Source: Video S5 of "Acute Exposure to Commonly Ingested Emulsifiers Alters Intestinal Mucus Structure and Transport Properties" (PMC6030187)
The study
The authors expose pig small-intestinal mucus to two food emulsifiers, carboxymethylcellulose (CMC) and polysorbate 80 (Tween), and test its structure and how nanoparticles and bacteria move in it.

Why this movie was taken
It is one of six videos (S1-S6) of E. coli MG1655 expressing GFP from a plasmid. Bacteria were mixed for 5 min with maleate buffer (MB, control), 1% CMC or 1% Tween, then added to MB or to mucus and imaged. The caption and frames do not say which condition this is; if the videos follow the order of the speed figure, S5 would be Tween-treated bacteria in MB, but this is unsure. Single panel, wide-field fluorescence on an inverted microscope; bacteria are the blurred spots. Coloured circles and lines are most likely the software tracking overlay (ImageJ Mosaic plugin), with colours telling tracks apart, not reporting a marker. Recordings were 20 s at 30 frames per second; playback timing and scale are not given.

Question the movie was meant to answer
How do individual E. coli move in this condition, in path shape and speed?

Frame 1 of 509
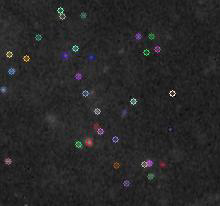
Individual E. coli MG1655 cells, made visible by plasmid-encoded GFP, are spread through the fluid mostly singly. Each is a rod about 2 µm long that, when motile, is driven by several flagella whose rotary motors run on the proton gradient across the inner membrane. In other work, counterclockwise rotation bundles the filaments and pushes the cell along a smooth run of roughly 10–30 µm/s, while a switch to clockwise rotation in one or more motors loosens the bundle and the cell tumbles to a new heading. A cell with idle motors only jiggles by Brownian motion or drifts with the fluid.

The experiment asks whether brief emulsifier exposure changes this swimming, by acting on the cell or on the medium. Tween could alter the cell surface or drag, CMC would mainly thicken the fluid, and a mucin network would add obstacles. Which condition this is remains uncertain.

At this moment about thirty cells are marked, with a few close pairs but no large clumps, so aggregation is not obviously limiting movement. Fainter, hazy cells probably lie above or below focus, implying that the population occupies depth and that swimmers may leave view. One frame cannot separate swimming from passive cells.

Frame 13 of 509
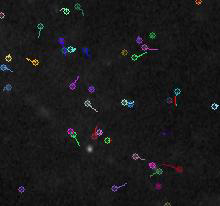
Many of these E. coli are probably swimming under flagellar power, because near neighbours travel in different directions at once, which a shared drift cannot explain. In the upper right, two cells move leftward on diverging paths while a third, close by, hardly shifts. Lower down, one cell runs rightward, leaving the longest trail, as others head left.

Most moving cells keep nearly straight paths, as expected if their flagella stay bundled through a run. At 30 frames per second this interval is only about 0.4 s, shorter than the roughly 1 s runs typical in other work, so few tumbles are expected. A hooked path near the top may be one reorientation, but one track cannot exclude a linking error.

Nearly stationary cells may have idle motors, be stuck, or be swimming along the optical axis. The hazy, bright cell low in the field loses its marker while still visible, so a lost track need not mean a departed cell. Open, straight paths suggest little confinement so far, but do not identify the treatment.

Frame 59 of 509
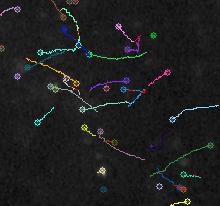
Flagella are driving sustained runs in many of these E. coli. Over about 1.5 s, cells cover similar distances in opposite directions while one marked neighbour near the top right stays put, so drift cannot account for their travel.

Several paths bend gently, mostly clockwise as displayed. In other work, E. coli near a surface circle because the flagellar bundle and body counter-rotate against it, so a nearby wall is probable. The hook I read earlier as a possible reorientation has grown into one of these arcs.

The best tumble candidate enters from the right edge: it slows, turns moderately, then regains speed, as expected when a bundle loosens and re-forms. The sharp reversal near the centre is less secure, because a new track continues the original heading, suggesting swapped identities.

The bright cell low in the field looks compact, then elongated and tilted, consistent with a rod rotating as it moves slowly. Long runs argue against tight confinement, but do not identify the treatment.

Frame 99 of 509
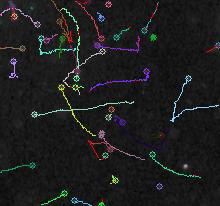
Several E. coli now end one run and begin another, the pattern expected when a flagellar bundle loosens and re-forms. The cell that entered from the right edge gives the clearest case: it stalls for a few tenths of a second, then swims off almost opposite to its old heading. A cell near mid-field stops more briefly and starts off at roughly a right angle. A third, at upper left, stalls for nearly a second before turning, long for a tumble, so it may instead have pointed along the optical axis or been mislinked.

Other cells keep running. One travels left at a steady pace, and several more arcs bend clockwise, strengthening the case for a nearby wall.

I understated the bright low cell's motility: its rod, now lying along its path, swims to the lower edge even while untracked. A marked cell at upper right still holds its place, so bulk flow cannot explain these movements.

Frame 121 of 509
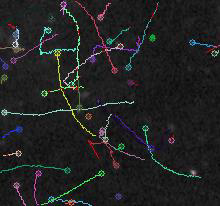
Flagellar thrust keeps most of these E. coli running in many directions at once: cells heading up, left, right and down-right all make long runs while the marked cell at upper right still holds its place. Their paces differ by nearly twofold, and the fastest is a straight runner crossing the lower field up and to the right. Several runners, including the long leftward one, curve clockwise despite different headings, as expected if they swim beside the same surface. At a few frame changes all the runners jump ahead together, as if frames were missing, so this interval is probably longer than the nominal 0.7 s and the shared spurt is not a change in the motors.

The best switch from pause to run comes from a cell left of centre: it had only jiggled, then leaves leftward and holds a steady pace, so its flagella probably re-bundled. Two others stop and restart more slowly. One, near the upper centre, creeps round counterclockwise into a new heading, which fits a weak or partial bundle better than wall-guided circling.

The cell that nearly reversed earlier bends right, then loses its track inside the field, perhaps by leaving focus. A hazy cell swims straight down under a new marker, so swimming extends beyond the focal plane and some tracks understate run length.

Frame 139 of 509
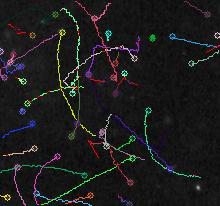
Bundled flagella keep most of these E. coli running through another 0.6 s, but not all at one pace: the fastest straight runner, crossing the lower field, covers nearly twice the distance of several arcing cells. Differences in motor output, body length or wall drag could explain this.

At least four cells tighten clockwise arcs, as expected beside a common surface. The cell that earlier left its pause heading leftward now bends counterclockwise, so it may be farther from that surface, near an opposite one, or turned by rotational diffusion.

Near the upper centre, a cell creeps for about 0.2 s, then swims off down and to the right, probably as its bundle re-forms. Close by, two runners converge on a hazy cell and one track ends; another marker then continues that heading, so the swimmer probably kept going under a swapped label. The three-legged track at upper left likewise ends as another runner reaches it, which does not show that its cell left.

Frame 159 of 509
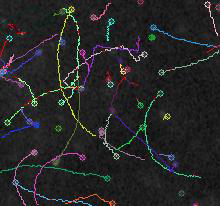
Surface-guided circling is now the commonest turn among these E. coli. One low-left runner has swung from upward through rightward to slightly down, and the long upward swimmer and at least three others keep bending clockwise with no pause, as expected if bundle and body counter-rotate beside one wall. The cell bending counterclockwise continues to do so, so it probably swims away from that wall or near another.

Two abrupt turns look more like tumbles. Near the bottom, an isolated cell turns by roughly 50° and swims on with little pause. Near the upper centre, the cell that had just resumed swimming stalls about 0.2 s, hooks upward for another 0.2 s, then turns rightward and nears a normal running pace, as expected if its bundle came apart and formed again.

The fast lower runner loses its track on meeting another path, but a new marker ahead fits its continuation, slower and curving slightly clockwise, so its run was probably not over. A bright unmarked cell also swims steadily to the lower edge, so tracking still misses motile cells.

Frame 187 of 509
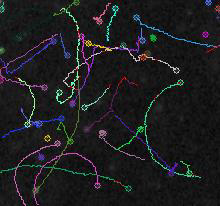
Surface-guided circling has now carried one E. coli through a half-turn: over roughly 0.9 s the low-left runner swings from rightward to straight down without pausing, so its bundle has stayed together while its heading reversed. Its lower-left neighbour, the long right-hand runner and two others also bend clockwise. Near mid-left, a slower cell draws a much tighter clockwise hook. In other work, circle size varies with cell length and distance from the wall, so these cells probably differ in one or both.

The upper-centre cell that had stalled and hooked now swims steadily rightward at a pace near that of the circling cells, so its bundle is driving it fully again. The fast lower runner, followed across two marker changes, drops to less than half its former pace at lower right and turns downward, probably as its bundle loosens. At left, a cell that had lingered beside a neighbour gradually speeds away rightward, while the neighbour barely moves.

The counterclockwise cell leaves by the left edge and the long upward swimmer by the top, so their tracks end with runs unfinished. A creeping cell below centre loses its track inside the field, its fate unclear.

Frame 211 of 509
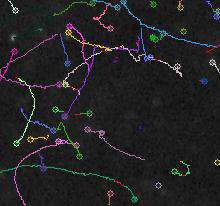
Runs are now ending as well as beginning, so these E. coli switch propulsion individually. Left of centre, a jiggling cell swims steadily leftward over the last half-second, probably after its bundle forms. The slow neighbour at the left edge likewise turns and swims up and to the right. Conversely, the long rightward runner that entered low at the left edge curves down and almost stops, and the upper-centre cell slows, pauses and backs up.

Clockwise circling persists: the half-turn cell leaves by the lower edge still curving, consistent with near-wall swimming. The slowed cell at lower right, probably the former fast runner, creeps through a tight clockwise loop of more than half a turn and then picks up speed. Such a slow, tight turn fits a bundle loosening and re-forming better than steady wall-guided circling.

The mid-left tight-hook cell stalls before its track ends. The long right-hand arc also ends inside the field, leaving its cell's fate unclear. Left of centre, tracks of two oppositely moving swimmers end as they approach, but new markers continue both headings, so both runs probably continued.

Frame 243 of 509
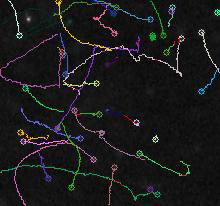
Flagellar propulsion is being regained by several E. coli that had faltered, while many others keep circling. The upper-centre cell that had backed up swims upward for about 0.7 s before slowing, so its bundle probably re-formed. The long rightward runner that had stalled in the lower field turns sharply up and to the right and swims on at a modest pace that fades by the end, as expected if its bundle re-forms only partly.

At least five runners bend clockwise without pausing: one exits at the left edge and another curves from down-right to down-left, again fitting a shared wall. The tight-loop cell at lower right instead swims fast and steadily straight, up and to the left, so its loop ended in a full run, as expected once a bundle has tightened again.

The sharp turns left of centre, where several paths meet, may be swapped identities rather than tumbles. At upper left, a bright swimmer loses its marker but stays visible. The stationary upper-right cell still argues against flow.

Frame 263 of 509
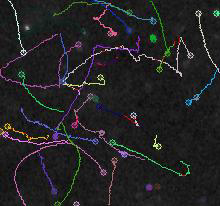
Flagellar propulsion keeps switching cell by cell: over about 0.7 s some E. coli change heading while others stall or keep running. The former tight-loop cell now runs straight up and to the left at nearly twice the pace of several arcing neighbours. It is probably the cell that was already fastest before its loop, so stronger propulsion of its own is a simpler explanation than lower drag after leaving a wall.

Left of centre, a rightward swimmer slows for about 0.1 s, then turns up and back left, a good tumble candidate. The upper-centre cell that had been swimming upward seems to pause and nearly reverse, but a hazy new marker appears just above, so identities may have swapped.

At least five cells keep bending clockwise without pausing, as near a shared wall. Near the top, one former runner barely advances and another only jiggles, so propulsion has faltered or their axes have tilted. The lower-field runner that had stalled and restarted loses its track beside a hazy cell, leaving its fate unresolved.

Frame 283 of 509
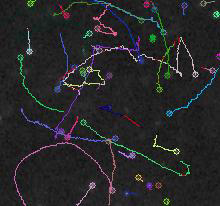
Flagellar thrust is returning in cells near the top while others keep circling. Over about 0.7 s, the cell that had only jiggled moves slowly leftward, and its stalled neighbour resumes down and to the right, so neither pause meant permanent motor failure.

The tumble candidate left of centre creeps for another 0.4 s or so before swimming left, so its reorientation was longer than I described. A cleaner case is an isolated cell at right of centre, which has turned from downward to rightward and holds that course, as expected after a tumble.

A second low-left runner has passed a half-turn clockwise without pausing, and several others bend the same way, again fitting a nearby wall. The runner that left its tight loop stays fast but now bends gently clockwise, by about 20°, so it too may feel the wall. A clockwise-bending cell descending from the top nearly matches its pace, so high speed and curved swimming can go together.

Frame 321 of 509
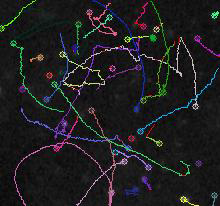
Flagellar runs now alternate with clearer reorientations while near-wall circling continues. Over about 1.3 s, the former tight-loop cell holds a nearly straight course up and to the left but loses about a third of its pace, so it no longer outruns its neighbours. A cell of similar speed descending from the top keeps bending clockwise.

A clockwise-arcing cell near the left edge slows, then turns sharply left, against its circling, so a tumble is more likely than surface steering. At right of centre, a downward swimmer turns leftward by nearly 90° and continues more slowly. The left-of-centre tumble candidate now swims steadily up and left, as expected with its bundle restored, and a near-stationary cell in the upper middle of the field accelerates up and right.

The second half-turn cell halts at the lower edge and backs up slowly; a swapped identity there is possible. Stationary cells at upper right still rule out strong bulk flow.

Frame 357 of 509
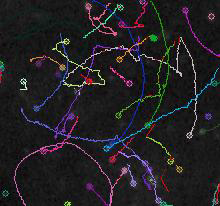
Several stalled E. coli regain flagellar thrust over these 1.2 s. An upper-centre cell creeps down and to the right, then accelerates; at upper left, a near-stationary cell starts a steady rightward run. The second half-turn cell, which had backed up from the lower edge, now swims up and to the right, so its halt was temporary if the label is correct.

The restored left-of-centre runner gives another good tumble candidate: it pauses for a few tenths of a second, then turns from up-left to up-right, as expected if its bundle loosens and re-forms.

The two long runners descending from the top keep bending clockwise without pausing, again fitting a nearby wall. The right-of-centre cell that turned leftward bends gently the other way, so the wall does not set every path.

The former tight-loop cell loses its track near another cell, leaving its fate unclear. A runner at lower right seems to stall, but a new marker continues its heading, suggesting swapped labels. The stationary upper-right cell stays put, arguing against drift.

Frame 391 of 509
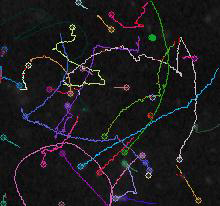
Flagellar bundles drive mostly uninterrupted runs over these 1.1 s, with roughly twofold differences in pace. One of the fastest cells runs straight up and to the left through the lower field, against several swimmers heading down-left, while the stationary upper-right cell stays put, so bulk flow is not the motor.

The upper-left cell that had started rightward now curves clockwise to straight down without pausing, and one long runner from the top still bends clockwise, as beside a wall. The right-of-centre cell that turned leftward keeps curving counterclockwise until it points steeply down, so its opposite bend persists; it may be swimming near an opposite surface.

A clear tumble candidate is low in the field: a downward swimmer slows for about 0.2 s, then leaves leftward. The left-of-centre tumbler instead recovers slowly, veering upward, perhaps with a weak bundle.

The other long runner's track ends on meeting a neighbour with a similar heading, so its fate is unresolved.

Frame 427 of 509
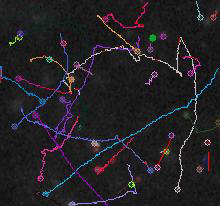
Flagellar bundles keep most of these E. coli running, but several runs falter over these 1.2 s. The low tumble candidate now swims steadily leftward, as expected with its bundle restored, and the fastest runner stays straight, up and to the left. The left-of-centre tumbler keeps a moderate upward pace until it disappears near the top edge, so I overstated its weak bundle. The second half-turn cell bends clockwise to rightward; its track ends, but new markers continue it.

The counterclockwise cell slows to a creep and loses its track as a bright swimmer nears, leaving the opposite-surface idea untested. The upper-left cell that curved downward now backs slowly up its path, a reversal or a swapped identity.

Near the upper right, a slow cell swings clockwise from rightward to down-left, either a tight wall-guided loop or a reorientation. Near the top, another stalls for over 0.5 s, then creeps down-left, consistent with slow re-bundling.

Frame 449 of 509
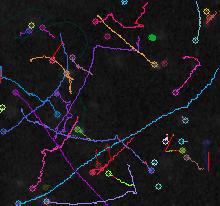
Flagellar thrust stays steady in most of these E. coli over about 0.7 s. The slow cell at upper right that swung from rightward to down-left now runs straight, so its hook was more likely a reorientation, with its bundle re-forming, than a wall-guided loop.

A cell left of centre slows for about 0.2 s, then leaves on a somewhat steeper downward heading, a modest tumble candidate. Nearby, the cell that backed up keeps creeping the same way, so this is sustained weak motion rather than brief jitter, though a swapped identity remains possible.

Clockwise bending persists in the long down-left runner, the low leftward cell and one descending from the top, while the fastest cell still runs straight. At upper left, one track jumps far faster than any runner swims; a new marker soon continues nearby, so this is probably a linking error. The long runner that came down the right side exits at the lower edge and a leftward runner at the left edge, so both runs end unfinished.

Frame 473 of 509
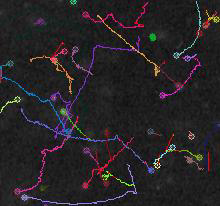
Near-wall circling again dominates these E. coli over about 0.8 s. Cells with very different headings all bend clockwise without pausing: the one descending from the top right, the low leftward one, one at lower right, and a hazy one rising along the right edge. The slow upper-right cell also resumes a clockwise bend, from down-left to nearly leftward, so I dismissed wall guidance of its earlier hook too readily.

Elsewhere propulsion falters. The modest tumble candidate left of centre swims down and right, then stalls for about 0.4 s. The straight runner at upper centre creeps downward and jiggles, but a hazy cell just ahead carries on its heading, so labels may have swapped. The backing-up cell has now retraced much of its path, which favours sustained reversed motion, though a crowded neighbour leaves its identity unsure.

At lower right, two swimmers cross and one marker jumps back, probably a linking error. The fastest runner exits left and the long down-left one at lower left, both still running.

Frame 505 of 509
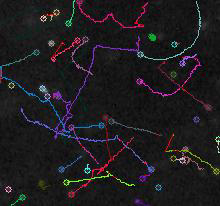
Flagellar propulsion in these E. coli ends as it began, with long near-wall arcs broken by separate pauses and restarts. Over about 1.1 s, the cell descending from the top right swings a further 50° or so clockwise without stopping, bringing its arc since it entered to well over a right angle, and the slow upper-right cell bends the same way to up-left, supporting wall guidance.

Two stalls end: the tumble candidate left of centre leaves rightward and holds a normal running pace, and a jiggling cell in the lower field swims steadily leftward, as expected when bundles re-form. A third, at lower right of centre, stays stalled throughout.

A hazy cell still extends the upper-centre runner's straight path, so that apparent stall was probably a label swap. The backing-up cell leaves its old path and creeps upward, weakening my reversal reading. Left of centre, two oppositely moving cells seem to pass and continue under new markers.

Overall, these bacteria swim with little confinement, more like cells in buffer than in a dense mesh, but neither treatment nor absolute speed can be established here.

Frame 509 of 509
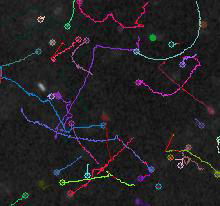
Bundled flagella keep the established runners going through this last 0.13 s or so, an interval too short for most cells to change behaviour. The cell from the top right carries its clockwise arc further up and to the left. Low in the field, one cell holds its leftward run, another keeps heading down-left and a third swims straight down, so thrust, not flow, still sets each direction.

The left-of-centre tumble candidate covers less ground than these runners over the last few frames. It had just run at full pace, so this is at most a momentary slowing and does not show a weak bundle. The slow upper-right cell barely advances, perhaps pausing, though this is too brief to call a tumble.

The bright rod left of centre loses its marker while plainly visible, and a leftward swimmer loses its track on reaching a hazy cell. The recording therefore ends with runs unfinished, and track length understates run length.

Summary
E. coli swims by turning several flagella with ion-driven motors. In other work, bundled filaments drive smooth runs, and motor reversal loosens the bundle, so the cell tumbles to a new heading. Here (times assume 30 frames per second), neighbours were already travelling in different directions by 0.4 s, while one cell at upper right held its place to the end at about 17 s, so thrust, not flow, moved the swimmers. At more than twenty frame changes all runners jump ahead together, as if frames are missing, which fits 509 frames from a 20 s recording; true times are therefore probably somewhat longer. Long arcs, mostly clockwise as displayed, were evident by 2 s. One cell turned through a half-circle without pausing by about 6 s, and others arced similarly until the end, probably steered by a nearby wall. From about 2–3 s, individual cells also stalled, turned sharply and restarted, probably as bundles loosened and re-formed. The fastest lower-field runner, followed across marker changes, slowed, crept through a tight loop and then sped off again. Some cells recovered within about 0.2 s, while others crept for longer. Swimmers continually entered and left focus or the field, and no large clumps formed. The population showed no clear overall gain or loss of motility.

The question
The movie answers this partly. Path shape is clear: many cells swim long, smooth, straight or gently curved runs, interrupted by pauses and sharp turns (frames 99, 139, 187, 391 and 509), while a minority creep or stay put. About 60% of tracked cell time was spent at running pace. Speed is only relative: runners differ by up to about twofold (frames 121, 139 and 263), and without a scale no absolute value follows. Marker swaps, jumps and early track losses (frames 139, 263, 449 and 509) make some turns doubtful and run lengths too short, and missing frames inflate apparent speed. Tracked the same way, Video S1 behaved most like this one, with a similar share of running time (about 56%) and, after scaling both files to 20 s, running paces within roughly 15% if magnification is the same. S2, S3 and S4 showed almost no sustained runs, and S6 showed fewer. If the videos follow the figure's order, S1 is the control in buffer and S5 Tween-treated cells in buffer, which would mean that Tween left swimming largely intact. The frames alone still cannot identify the treatment.

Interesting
First, arcs share one handedness: about 60–70 of some 80 long runners bent clockwise overall, and strong clockwise bends outnumbered the reverse by at least ten to one. One cell bent the opposite way for over 1 s (frames 357–391). In other work, E. coli circles clockwise at a solid wall and counterclockwise at an air–liquid interface (PMC5822344), in each case as seen from the liquid side. Seen from below on an inverted microscope, clockwise paths would fit the upper glass, or the lower glass if the image is mirrored. S1 shows a weaker bias of the same sense, so the handedness is not special to this condition. I am confident of the bias, but not of which surface or of the exception's cause. Imaging at known heights, with mirroring checked, would test it.

Second, several pauses lasted 0.4 s or more, longer than the roughly 0.1–0.2 s tumbles reported in other work (PMC12173490). Bundles may re-form slowly, perhaps hindered by the wall, or cells may have tilted or been mislinked. In other work a solid surface makes tumbles rarer (PMC5082759), which would also favour the long arcs. Confidence is low to moderate. Labelled flagella, 3D tracking and a non-tumbling mutant would separate these.

Third, the upper-right cell scarcely moved for nearly 17 s, less than free Brownian motion would probably allow, so it may adhere to the wall. Confidence is moderate. Refocusing on the glass and comparing adhesion with and without Tween, and with flagella- or fimbriae-deficient mutants, would test this.

